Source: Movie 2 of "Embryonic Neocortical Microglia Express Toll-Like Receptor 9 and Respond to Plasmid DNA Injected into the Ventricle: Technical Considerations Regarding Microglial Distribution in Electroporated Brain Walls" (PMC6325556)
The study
The authors use in utero electroporation, in which plasmid DNA is injected into the lateral ventricle of the embryonic brain and electrical pulses are applied, to label neural-lineage cells in mice whose microglia are fluorescent. They examine where microglia lie in the cortical wall under different injection conditions.

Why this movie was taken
It shows the condition in which plasmid DNA was injected together with ODN 2088, an oligonucleotide antagonist of Toll-like receptor 9; a companion movie shows plasmid DNA without it. CX3CR1-GFP mouse embryos were electroporated at embryonic day 12; at day 14 the forebrain was cut into 350 µm coronal slices with meninges intact, cultured in collagen gel and filmed by confocal microscopy. Green: CX3CR1-GFP (microglia). Magenta: Lyn-mCherry, from the plasmid (electroporated neural-lineage cells). Single panel, one image per 10 min; printed clock (h:min) 00:00 to 09:50. Scale bar 100 µm.

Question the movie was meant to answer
Where are the microglia in the cortical wall in this condition, and how do they behave over about 10 h?

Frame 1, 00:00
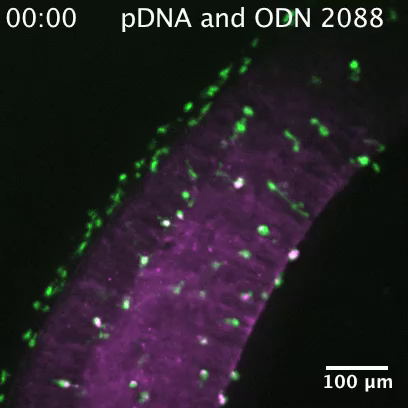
This is a slice of the E14 mouse cortical wall, with meninges on its outer face and the ventricle on its inner face. Neural progenitors divide near the ventricle, and their daughters move outward along radial fibres to build the cortical plate. Lyn-mCherry, a membrane-anchored reporter, marks the lineage electroporated two days earlier; its signal fills much of the wall and is strongest in a mid-wall band, probably densely packed membranes of young neurons and their processes. Microglia are a separate lineage, yolk sac-derived immune cells that colonise the wall and clear dying cells. Bacterial plasmid carries unmethylated CpG motifs, which TLR9 detects in endosomes; ODN 2088 blocks that step, so the movie tests where microglia settle when plasmid is present but this sensing is dampened.

At the start, CX3CR1-GFP cells line the meninges, where they probably include macrophages as well as microglia. Within the wall, microglia are scattered from beneath the pia to the ventricular surface, without one dominant cluster. Some are rounded; others are elongated, including one stretched roughly radially toward the ventricle. Many carry strong mCherry with their GFP, most likely engulfed debris from electroporated cells, though overlap in depth could contribute. A single frame cannot yet show who is moving.

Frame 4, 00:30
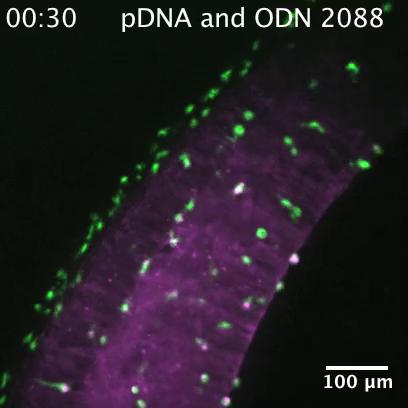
Microglia inside the wall are actively migrating and reshaping, in both directions along the radial axis, so there is no shared drift toward one layer. The long radial cell near the ventricle draws in its branched inner tips while its outer end advances roughly 30 µm inward, shortening to less than half its length. It probably pulls its body along the extended process by actomyosin contraction. A subpial microglia does the reverse: it stretches thin, then shortens toward the pia. Deeper in the wall, another retracts its pia-directed process and becomes compact.

One mCherry-laden microglia travels about 25 µm with its mCherry signal still attached, which favours engulfed material over chance overlap in depth, at least for that cell. Cargo evidently does not prevent movement. Several rounded cells and those at the ventricular surface stay nearly put, as do most meningeal cells. Overall, microglia remain dispersed across the wall.

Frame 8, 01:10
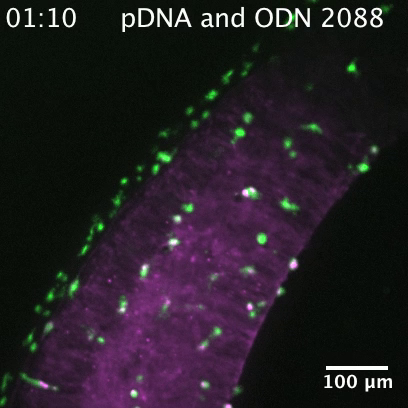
Microglia are moving in steps: a process extends first and the body follows, cargo included. One mCherry-laden cell mid-wall pushes a GFP-positive process toward the ventricle by 00:40. Its mCherry then spreads into the stretched cell before it shortens again, roughly 20 µm from its start. The mCherry now resolves into separate clumps within the same cell, strengthening the case for engulfed material, probably held in phagosomes. Near the pia, another laden microglia lengthens its outward process over about 30 min, then its mCherry jumps some 30 µm along it between 01:00 and 01:10. This delay suggests that the process anchors before contraction moves the body.

A cargo-free subpial microglia travels about 25-30 µm outward, fastest in the first 10 min, and joins the row of cells at the pial border; whether it enters the meninges cannot be told here. Other microglia, including a rounded one in the inner wall, barely move beyond the slice's slight drift, which carries the ventricular side about 14 µm along the wall in this first hour. Traffic still runs both ways, and microglia remain dispersed across the wall.

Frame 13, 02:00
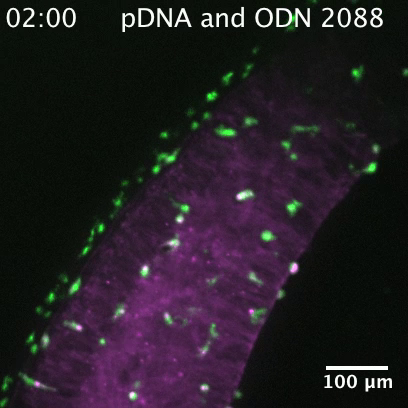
Microglia keep migrating in short bursts between pauses, and the process-first step now shows clearly in another cell. In the outer wall, an mCherry-laden microglia stretches a thin process about 50 µm toward the pia by 01:50. By 02:00 it has shortened, and its mCherry has moved roughly 20 µm outward at the rear of the cell. This fits cargo carried in the body, which is pulled forward when the cell contracts.

A cargo-free microglia beneath the pia stays round until 01:30, then lengthens obliquely to the radial axis and shifts about 18 µm outward by 02:00, more than half of it in the first 10 min. At the ventricular surface, another sends out processes, then moves its body to the edge, trailing a thin one behind.

Several laden microglia along the outer edge of the mCherry-rich band barely travel, though one reaches toward the pia; they may be digesting debris or sampling locally. Migration still runs both ways, and microglia remain spread across the wall, with no cluster forming in any layer.

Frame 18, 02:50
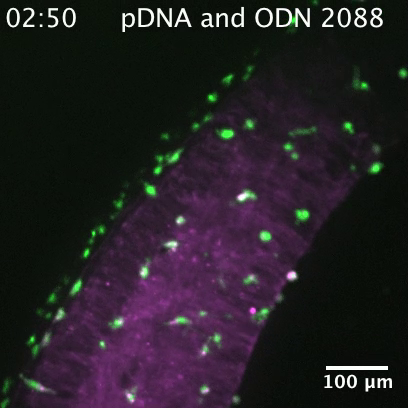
Individual microglia commit to brief runs and then stop, some moving toward the pia and others toward the ventricle. The fastest is a cargo-free microglia in the outer wall, which follows its pia-directed process about 60 µm by 02:30, then rounds up just beneath the pia. The laden cell that was beside it stays put, so they were probably not answering one shared cue with equal force.

Farther along the outer wall, a laden microglia leaves its mCherry at the inner end while reaching outward, then gathers it beneath the pia by 02:50. A mid-wall laden cell shifts about 20 µm toward the ventricle with its mCherry at the rear, so cargo trails in both directions.

Near the ventricle, an mCherry body becomes compact and distinct beside a reshaping microglia, with little GFP over it. It may be a dying cell or debris in contact, but uptake is not shown. Microglia remain dispersed across the wall.

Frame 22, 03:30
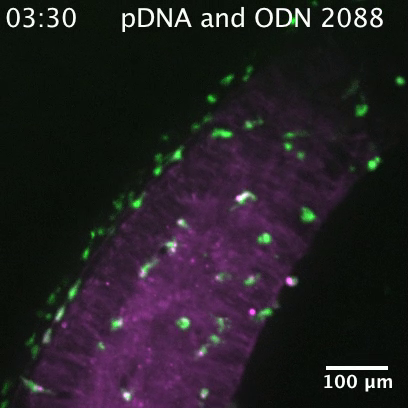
Microglia don't always follow their processes. The mid-wall cell with the large mCherry load sends a thin process about 35 µm along the wall, roughly parallel to the pia, by 03:20, then withdraws most of it by 03:30 while its body stays put. Extension can therefore be a probe as well as the first step of a move, probably depending on whether the tip finds adhesion or a cue. Microglia evidently sample sideways as well as along the radial axis.

Other cells do travel. The one that rounded up just beneath the pia slides about 30 µm along the pial border between 03:00 and 03:10, then stops, so movement continues along the surface once a cell has reached it. Another, in the inner wall, stretches and shifts about 30 µm toward the ventricle. Just beneath the pia, two neighbours reach in opposite directions. The mid-wall cell with trailing mCherry draws its cargo into the soma and is a smooth sphere from 03:10, no longer moving.

One microglia near the ventricle fades from view, most likely leaving the focal plane. The compact mCherry body there remains outside its neighbour, with no uptake over 40 min. Microglia remain dispersed.

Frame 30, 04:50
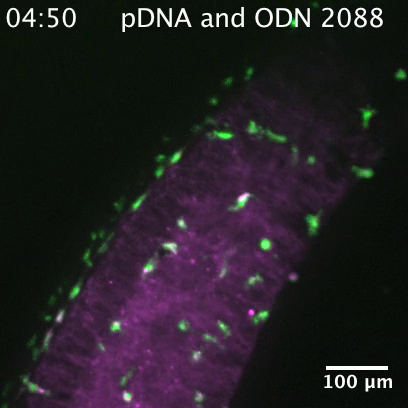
One mid-wall microglia probably divides. The formerly laden cell that rounded at 03:10 stays a nearly still sphere about 20 µm across until 04:00. At 04:10 two smaller round bodies, touching, occupy its place, and they stay paired until 04:40. A long rounded phase followed by two similar halves fits mitotic rounding and cytokinesis, and embryonic microglia are known to proliferate while colonising the brain [PMC8732885]. Without a chromatin marker, a second cell arriving from another depth cannot be fully excluded. At 04:50 only one, dimmer body remains in view; its partner has probably left focus.

Others keep migrating. One in the wall stretches to about 60 µm by 04:00, holds that length until its body catches up, and shortens about 30 µm nearer the pia, close beside a neighbour. Near the ventricle, another throws out a long process and withdraws it, again a probe.

The heavily laden mid-wall cell lengthens one end parallel to the pia while its mCherry shifts to the opposite end, perhaps repolarising, with little net travel. A laden cell at the ventricular surface loses GFP and mCherry together, as a cell leaving focus would. The compact mCherry body is still not engulfed after two hours. Microglia remain dispersed.

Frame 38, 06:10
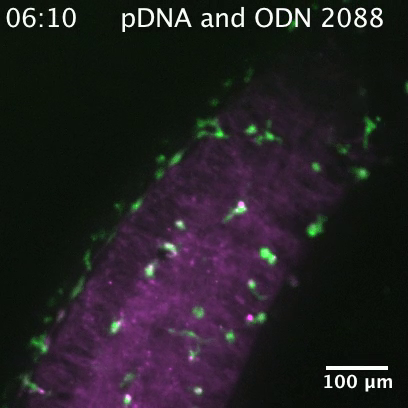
Microglia converge as well as disperse. A laden cell from the middle of the wall comes into focus, rounds up by 05:30, and most likely runs about 50-60 µm toward the ventricle between 05:40 and 06:00, reaching the round, cargo-free microglia there. By 06:10 the two touch, and one carries a faint mCherry spot, which marks this pair as an encounter between two separate cells.

The body left from the probable division changes state: from 04:50 to 05:20 it dims and becomes hollow-centred, shifts about 30 µm by 05:30, then stops and stays round. Vacuolation, early death or a move out of the focal plane could each produce this.

The heavily laden mid-wall microglia consolidates its mCherry into one compact ball cupped by GFP, probably material held in a large phagosome. It barely travels, then by 06:10 extends another process parallel to the pia, away from the ball.

Near the ventricle, one microglia stretches radially to about 75 µm, while a laden neighbour rounds and keeps a thin ventricle-directed process. Beneath the pia, some become more branched. The compact mCherry body still sits beside its microglia, unengulfed. Microglia remain dispersed across the wall.

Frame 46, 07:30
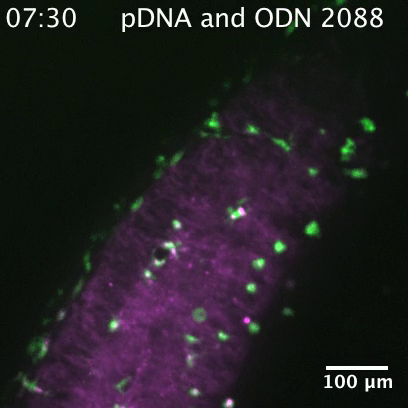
Microglia that met in the inner wall part quickly. The touching pair separates to about 35 µm by 06:20, one cell keeping its faint mCherry spot. A thin link briefly spans them at 07:20, but by 07:30 they are apart again, so this was contact without lasting clustering. Their laden neighbour withdraws its ventricle-directed process and rounds up, and the long radial microglia shortens to a compact body within 10 min.

The heavily laden mid-wall cell retracts its process, and its single mCherry ball becomes at least two clumps by 07:00, at opposite ends of the body. Its cargo is therefore probably held in several phagosomes, which can line up or separate as the cell reshapes.

In the outer wall, laden microglia reach around a dark, roughly 20 µm hole, possibly a vessel lumen. The dim, hollow body left from the probable division no longer travels and stays about the same size; at 07:00-07:10 it is a clear ring with a dark centre. This favours vacuolation, slow death or defocus over preparation for another division. Cells along the upper ventricular edge keep reshaping and touching. The compact mCherry body remains unengulfed, and microglia still occupy the whole wall.

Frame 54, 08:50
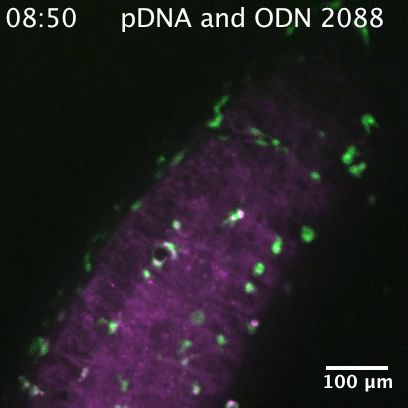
The microglia near the ventricle probably now engulfs the compact mCherry body that lay unengulfed beside it for hours. Body and cell stay side by side, about 15 µm apart centre to centre, until 08:00. Between 08:00 and 08:30 the body itself shifts about 15 µm into the cell, its mCherry dimming by about a fifth in the first 10 min, and the two stay together through 08:50. This directed move is what a closing phagocytic cup would produce, though the mCherry could still lie above or below the cell.

Elsewhere, microglia mostly probe without travelling. The heavily laden mid-wall cell withdraws one process and extends another in the opposite direction, both roughly parallel to the pia, its mCherry clumps still in the body. At the pial border, a GFP-positive body appears beside a resident cell at 08:00; by 08:50 they form one chain, either two cells touching or one stretched cell. Ventricular-edge cells keep reshaping and touching.

Laden cells still rim the dark hole, as perivascular microglia would. The dim disc, still in the same place, neither divides nor fragments. Microglia remain dispersed across the wall.

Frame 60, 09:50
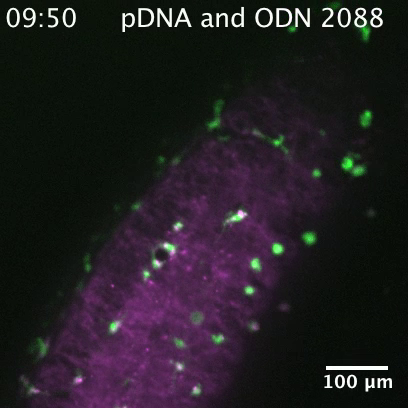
Microglia end the movie still spread from the meninges to the ventricular surface, mostly probing in place. The ventricular-edge cells push out short processes around 09:00-09:20, then withdraw them and round up with little net travel; the touching pair there stays in contact. The heavily laden mid-wall cell reduces its branches to one main process, its mCherry still at the opposite end, so this repolarisation has not become a run.

Deeper in the wall, an mCherry-carrying microglia stretches mainly along the wall, roughly parallel to the ventricular surface, with mCherry specks strung along its process, then becomes compact by 09:50. Near the ventricle, the once-separate mCherry body stays within a small, dim GFP profile and moves with it. This fits uptake and perhaps degradation, but focus loss would also dim both signals.

Laden cells still rim the dark hole, and the dim disc remains unchanged. Over about 10 h, local motility produced no lasting accumulation in one layer. In the companion plasmid-only slice, by contrast, many microglia line the ventricular surface. The difference is consistent with dampened TLR9 sensing, but one slice per condition cannot establish that ODN 2088 is the cause.

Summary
Microglia, immune cells of yolk-sac origin, patrol a wall being built by neural progenitors and their daughters. At 00:00 they lie from the meninges to the ventricular surface, and many carry mCherry. Because this mCherry travels with the cells and breaks into clumps (by 01:10), it is most likely engulfed debris from electroporated cells. Early on, individual microglia make short runs toward the pia or the ventricle, and one slides along the pial border (03:00-03:10). A process usually extends first, then the body follows, probably by actomyosin contraction, with cargo often at the rear (01:10-02:50). Other processes, including ones parallel to the pia, are withdrawn without travel, so extension also serves as probing (03:30). One mid-wall microglia rounded for about 50 min and probably divided at 04:10. Two others met at about 06:00 and parted by 06:20. Near the ventricle, one probably engulfed an mCherry body (08:00-08:30). Later, cells mostly probed in place, and several in the inner wall were round and nearly still (07:30-09:50). This could reflect a change of state, local retention or slice ageing. Meningeal signal also faded, probably in part through loss of focus.

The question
Microglia stay dispersed across the cortical wall: beneath the pia, mid-wall and at the ventricular surface, with GFP-positive cells also in the meninges (00:00, 03:30, 07:30, 09:50). They are not uniform: laden cells sit along the outer edge of the mCherry-rich band, and round ones in the inner wall late on. They move in brief bursts both ways, probe, contact neighbours and part, without lasting accumulation in one layer. Only about a tenth of in-wall microglia lie within 30 µm of the ventricular surface throughout. In the companion plasmid-only slice it is about 40-50% over the first 3.5 h and a quarter to a third later. Dispersal resembles the homogeneous distribution known for the E14 mouse cortex [PMC7118101]. This is consistent with ODN 2088 preventing a ventricular accumulation, but it is one slice per condition in a changing focal plane, and TLR9 activity is not measured. No-plasmid and control-oligonucleotide slices, and more embryos, are needed.

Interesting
1. Laden microglia rim a dark hole about 20 µm wide, visible beside one cell by 02:00 and bordered by several at 07:30 and 09:50. It could be a vessel, where cells anchor or clear debris. Confidence is moderate that the cells persist there, low that it is a vessel. Endothelial labelling with z-stacks would test this.

2. A compact mCherry body stayed beside microglia near the ventricle from about 02:50 to 08:00, then moved about 15 µm into one of them within 30 min. Contact may not suffice for uptake; the target may first need to expose "eat-me" signals such as phosphatidylserine. Confidence in uptake is moderate to high, in the cause low. Annexin V, a lysosomal dye and z-stacks would help.

3. After the probable division at 04:10, the one body still in view became a dim, hollow-centred disc by 05:20, shifted about 30 µm, then stayed still from 05:30 to 09:50. Vacuolation or slow death of a daughter could explain this; defocus is an alternative, and mitosis is unlikely over that time. Confidence is moderate in the division, low in the daughter's fate. Death and lysosomal dyes, a chromatin marker and z-stacks would distinguish these.

